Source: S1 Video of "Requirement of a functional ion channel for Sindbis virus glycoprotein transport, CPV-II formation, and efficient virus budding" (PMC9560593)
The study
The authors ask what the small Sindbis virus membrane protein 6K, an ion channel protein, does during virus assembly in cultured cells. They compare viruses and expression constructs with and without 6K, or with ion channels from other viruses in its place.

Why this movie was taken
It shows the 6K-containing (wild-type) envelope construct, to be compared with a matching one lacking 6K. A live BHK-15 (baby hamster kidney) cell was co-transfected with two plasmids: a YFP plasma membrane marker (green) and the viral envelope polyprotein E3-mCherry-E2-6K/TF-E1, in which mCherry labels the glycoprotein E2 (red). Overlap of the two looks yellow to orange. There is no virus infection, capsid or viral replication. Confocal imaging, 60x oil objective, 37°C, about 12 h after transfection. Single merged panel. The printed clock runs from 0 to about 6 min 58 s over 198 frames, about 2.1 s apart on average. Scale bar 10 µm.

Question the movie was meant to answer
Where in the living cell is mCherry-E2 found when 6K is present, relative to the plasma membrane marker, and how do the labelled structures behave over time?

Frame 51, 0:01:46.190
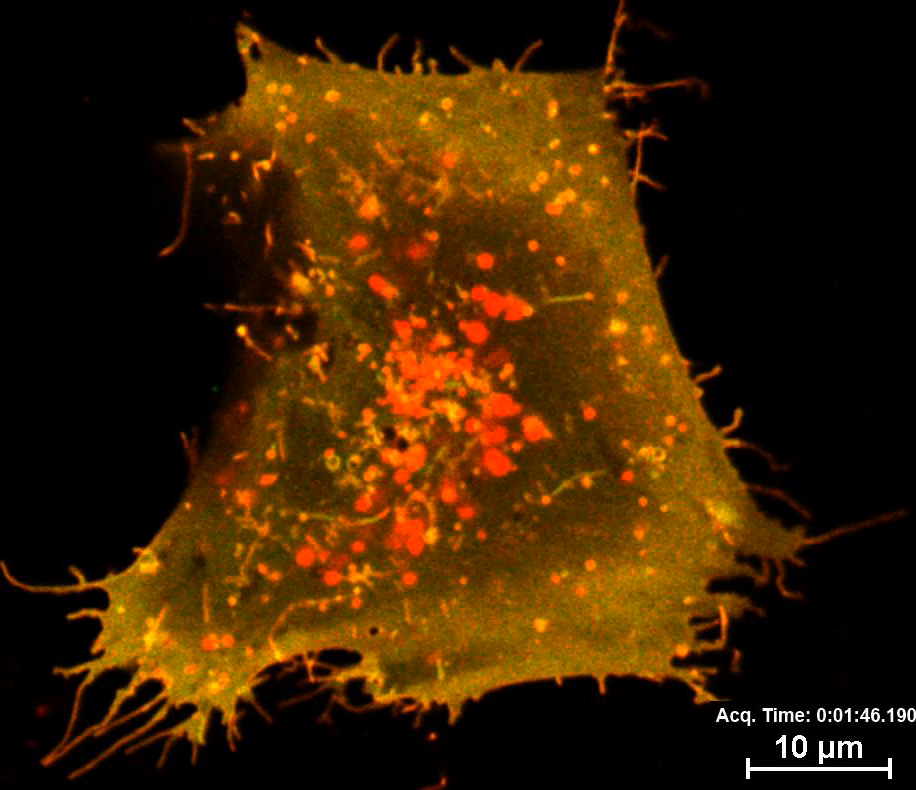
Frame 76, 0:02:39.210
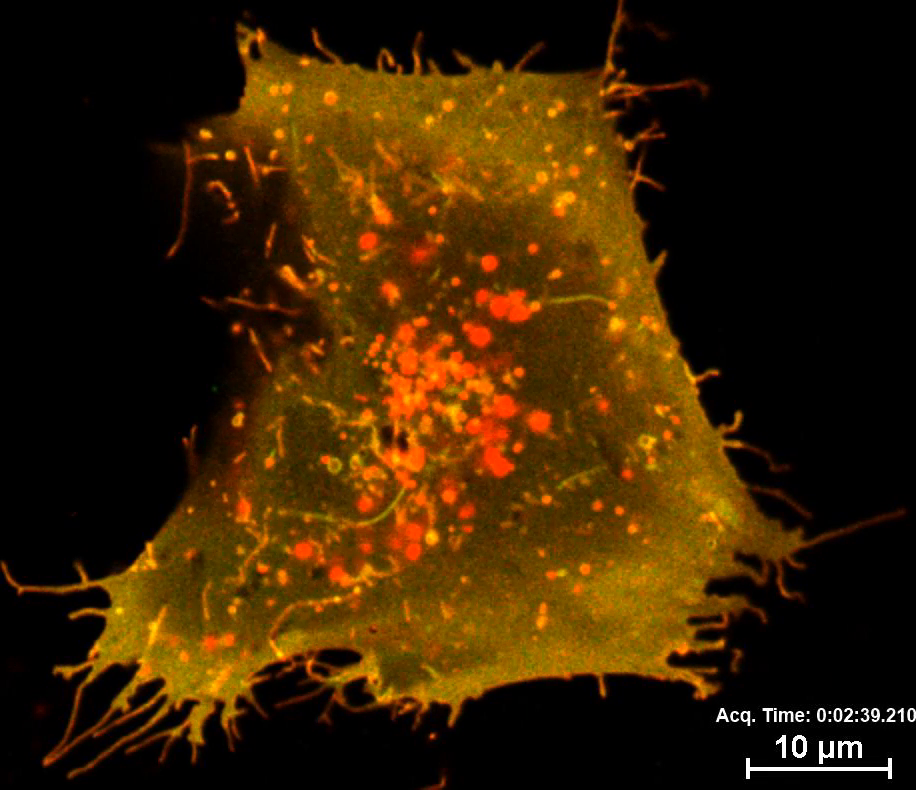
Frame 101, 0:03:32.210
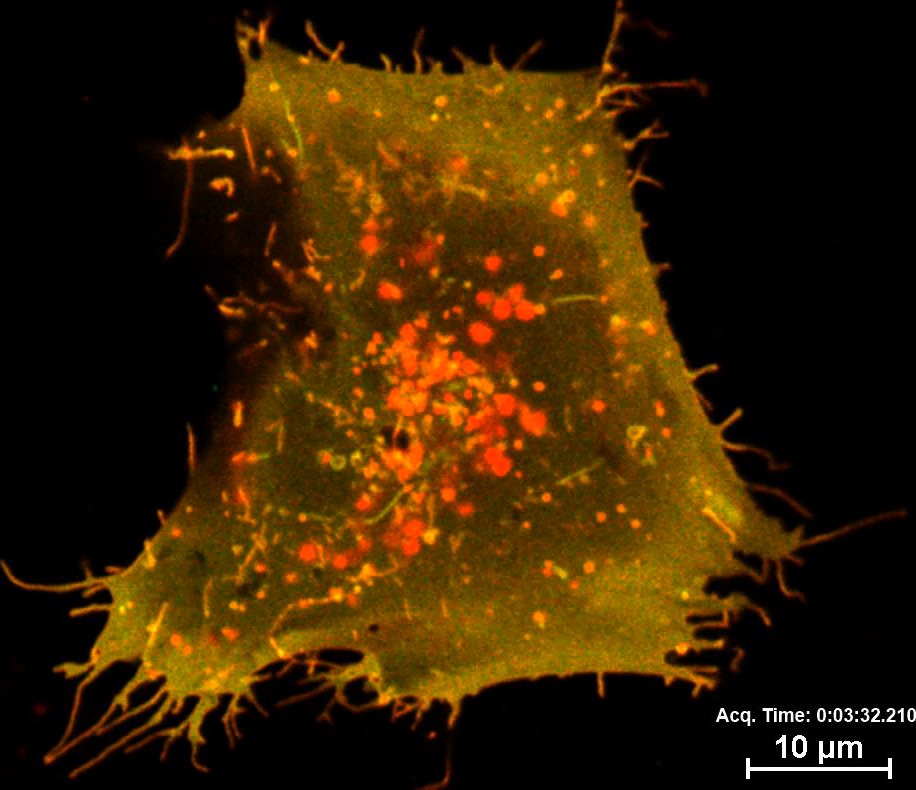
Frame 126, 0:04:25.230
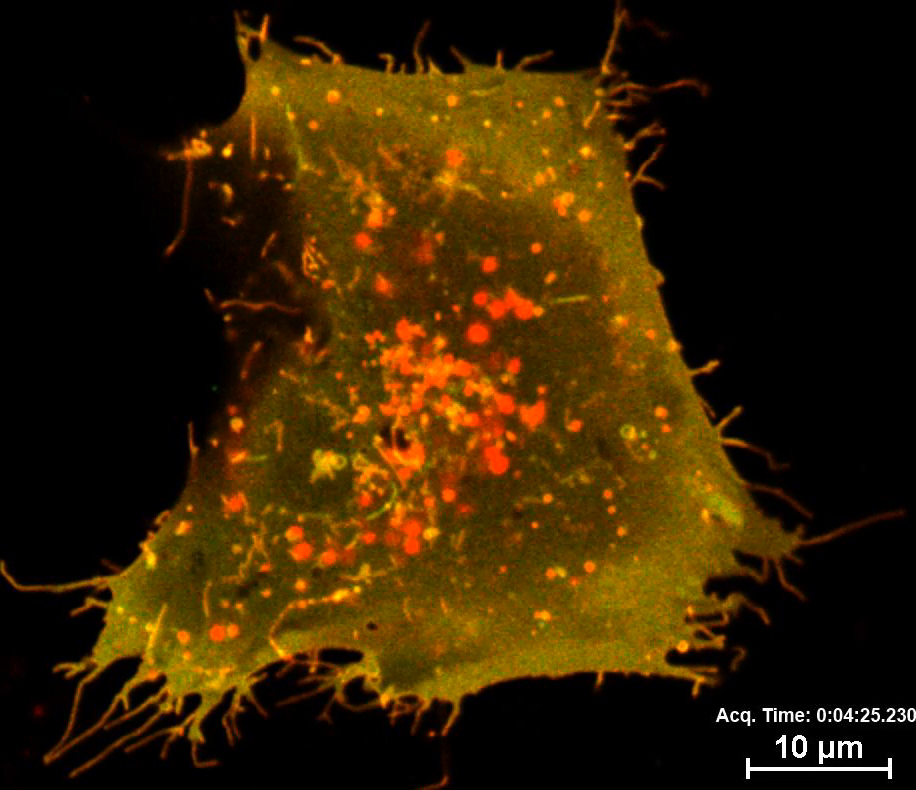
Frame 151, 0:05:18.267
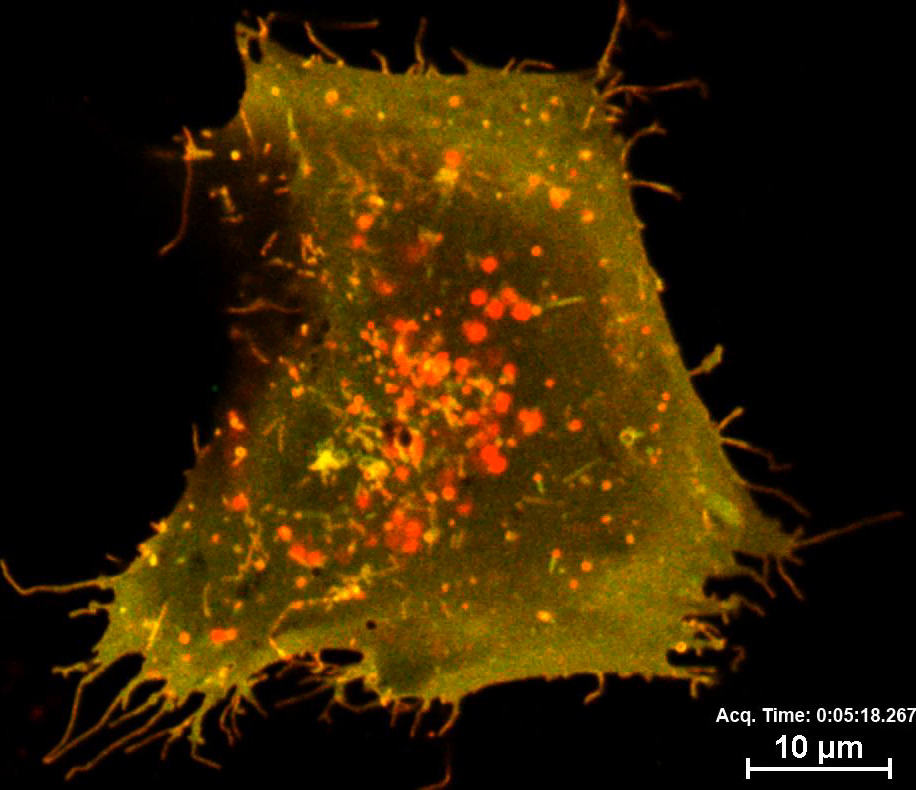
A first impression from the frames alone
E2-poor, YFP-rich tubule stays paired with an E2-bearing vesicle for minutes. Seen: a YFP-rich tubule forms behind an outward-moving E2-bearing vesicle, extends in runs, partly retracts and then persists to the end, with its inner end close to another E2-bearing vesicle. A second similar tubule lies nearby late in the movie. Inference: the cell may sort a lipid-anchored or bulk membrane marker into tubules while E2 stays in the vesicular part, so E2 would recycle less efficiently than bulk membrane. Persistence argues against a channel-lag artefact. Continuity of membrane is not shown.

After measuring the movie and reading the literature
Some membrane-marker tubules carry little viral spike protein
In one cell making Sindbis envelope proteins, three long thin tubes filled with a general membrane marker showed half or less of the viral E2 signal, relative to that marker, seen on three other threads; whether the tubes are drawn out of the E2-filled vesicles near them is unresolved.

What is missing comes first. Nothing here tests whether tubes and vesicles share a membrane, what the tubes are, or whether they look the same without viral protein. The test of whether they pair with vesicles more than by chance is too weak to settle single cases.

The first reader saw something real. At about 1 min 6 s a thin yellow-green tube forms behind an orange E2-bearing vesicle heading for the cell edge. It lengthens in two runs to nearly 6 µm, shortens to about 3.4 µm and lasts to the end of the movie. The leader stays at its tip for about 105 s, then is left behind. A second tube, about 2 µm long, appears within two frames beside another E2 vesicle and stays. I found a third, which extends 6 µm inward from near the lower margin.

All three are poor in E2 relative to the membrane marker. Their red/green ratio is 0.6-1.1, while three orange threads measured in the same way read 1.9-3.6. Against the cell surface the gap is smaller. Fading of red by 27%, channel delay and thinness do not explain it, but this is a compressed merged video, so only direction and rough size count. Such tubes are a minority: only 0-3 of 9-13 linear objects per frame were so green in an unbiased pick, which also missed tubule 1 twice.

Are they pulled out of E2 vesicles, leaving E2 behind? Evidence is split. For it: an E2 vesicle is near each of the three at birth, and the first two tubes score about like synthetic true pairs. Against it: the second tube holds about three times the marker of the vesicle beside it, which loses none beyond noise, so other membrane or another focal plane must contribute. Many green tubes sampled across the movie sit no closer to vesicles than chance. The vesicle near the third tube passes by in the other direction.

In the cell lacking 6K a green tube with no positive red also appears, so such tubes do not need 6K, but that cell has little surface E2.

The simplest reading, inferred, is ordinary host tubules (compare) that admit general membrane more readily than E2. The source paper shows the movie for E2 at the surface; its Fig 3 neither marks nor discusses these tubes. Searches found no report of E2 being low in such tubes, though differential sorting into tubules is a known kind of event. This is a modest lead from one cell.

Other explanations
1) Sorting at a vesicle neck (first reader), ~25%. For: 3 of 3 births close to an E2 vesicle; tubule 1 forms behind its leader; tubule 1 and 2 end distances give null p 0.06-0.31, similar to synthetic true pairs (mean 0.17). Against: YFP budget of tubule 2; leader and tubule 1 separate; 43 sampled detections of green-rich tubules sit at chance distance (10.2 px v 9.9 px, mean p 0.52).
2) New marker leaving the Golgi in E2-poor carriers, ~15%. For: YFP also lies at a juxtanuclear, Golgi-like place in S2. Against: tubule 3 moves inward from the margin.
3) Artefact as full cause, ~5%. Channel lag: excluded by tubules that stand still for many frames. Bleaching: tubule 1 is low from its first frames. Codec or thinness: thin orange threads read 1.9-3.6 with the same method. But the merged, compressed 8-bit video with saturated red makes absolute ratios unreliable.
4) Tubule 2 sliding in from another plane: open for that event (~30%); would explain its YFP budget and leaves the colour result unchanged.

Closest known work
Nearest opened: PMC8353527. Same: long host recycling tubules carrying CD59 and MHC I, some reaching the cell margin; Rab11 tubules over 2 µm lasting beyond 100 s were rare (6/325) in control cells. Differs: no viral glycoprotein, no comparison of two cargoes in one tubule. Left as new: low Sindbis E2 relative to a membrane marker in 3 tubules of one cell.
PMC6058287 (opened): cytomegalovirus holds host cargo in sorting endosomes. Same: selective retention. Differs: host cargo, infection.
PMC4690852 (opened by keyword): mCherry-E2 Sindbis virus, vesicles to the surface and filopodia; no recycling tubules in the passages found.
PMC7725609 (opened, but the keywords found nothing relevant; abstract): tubular endocytosis from the surface.
PMC4214196, PMC7199855, PMC5537229: abstracts only.

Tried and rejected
Pairing by randomisation: my first report leaned on this too much. Its positive control, 40 synthetic tubules placed 4 px from a spot, gave mean p 0.17 and only 5% with p <= 0.1, so it cannot decide a single tubule. As a group, 0.52 differs from 0.17, but the 43 detections include repeats, central crowding and a slightly different detector threshold. Tubules 1 and 2 score like true pairs.
YFP loss from the vesicle beside tubule 2: none beyond noise; against the last seven frames before birth (3799) the fall is about 11%, ~435 units, far below the tubule's gain. E2 loss untestable: red saturated.
'No E2 vesicle at tubule 3': withdrawn; one is near at birth. The later spots reported along x=250 by the detector lie on the tubule itself.
Length of tubule 3 at frames 183-198 merges with an orange thread (R/G 0.92-1.03) and was not used.
Repeated frames: none.

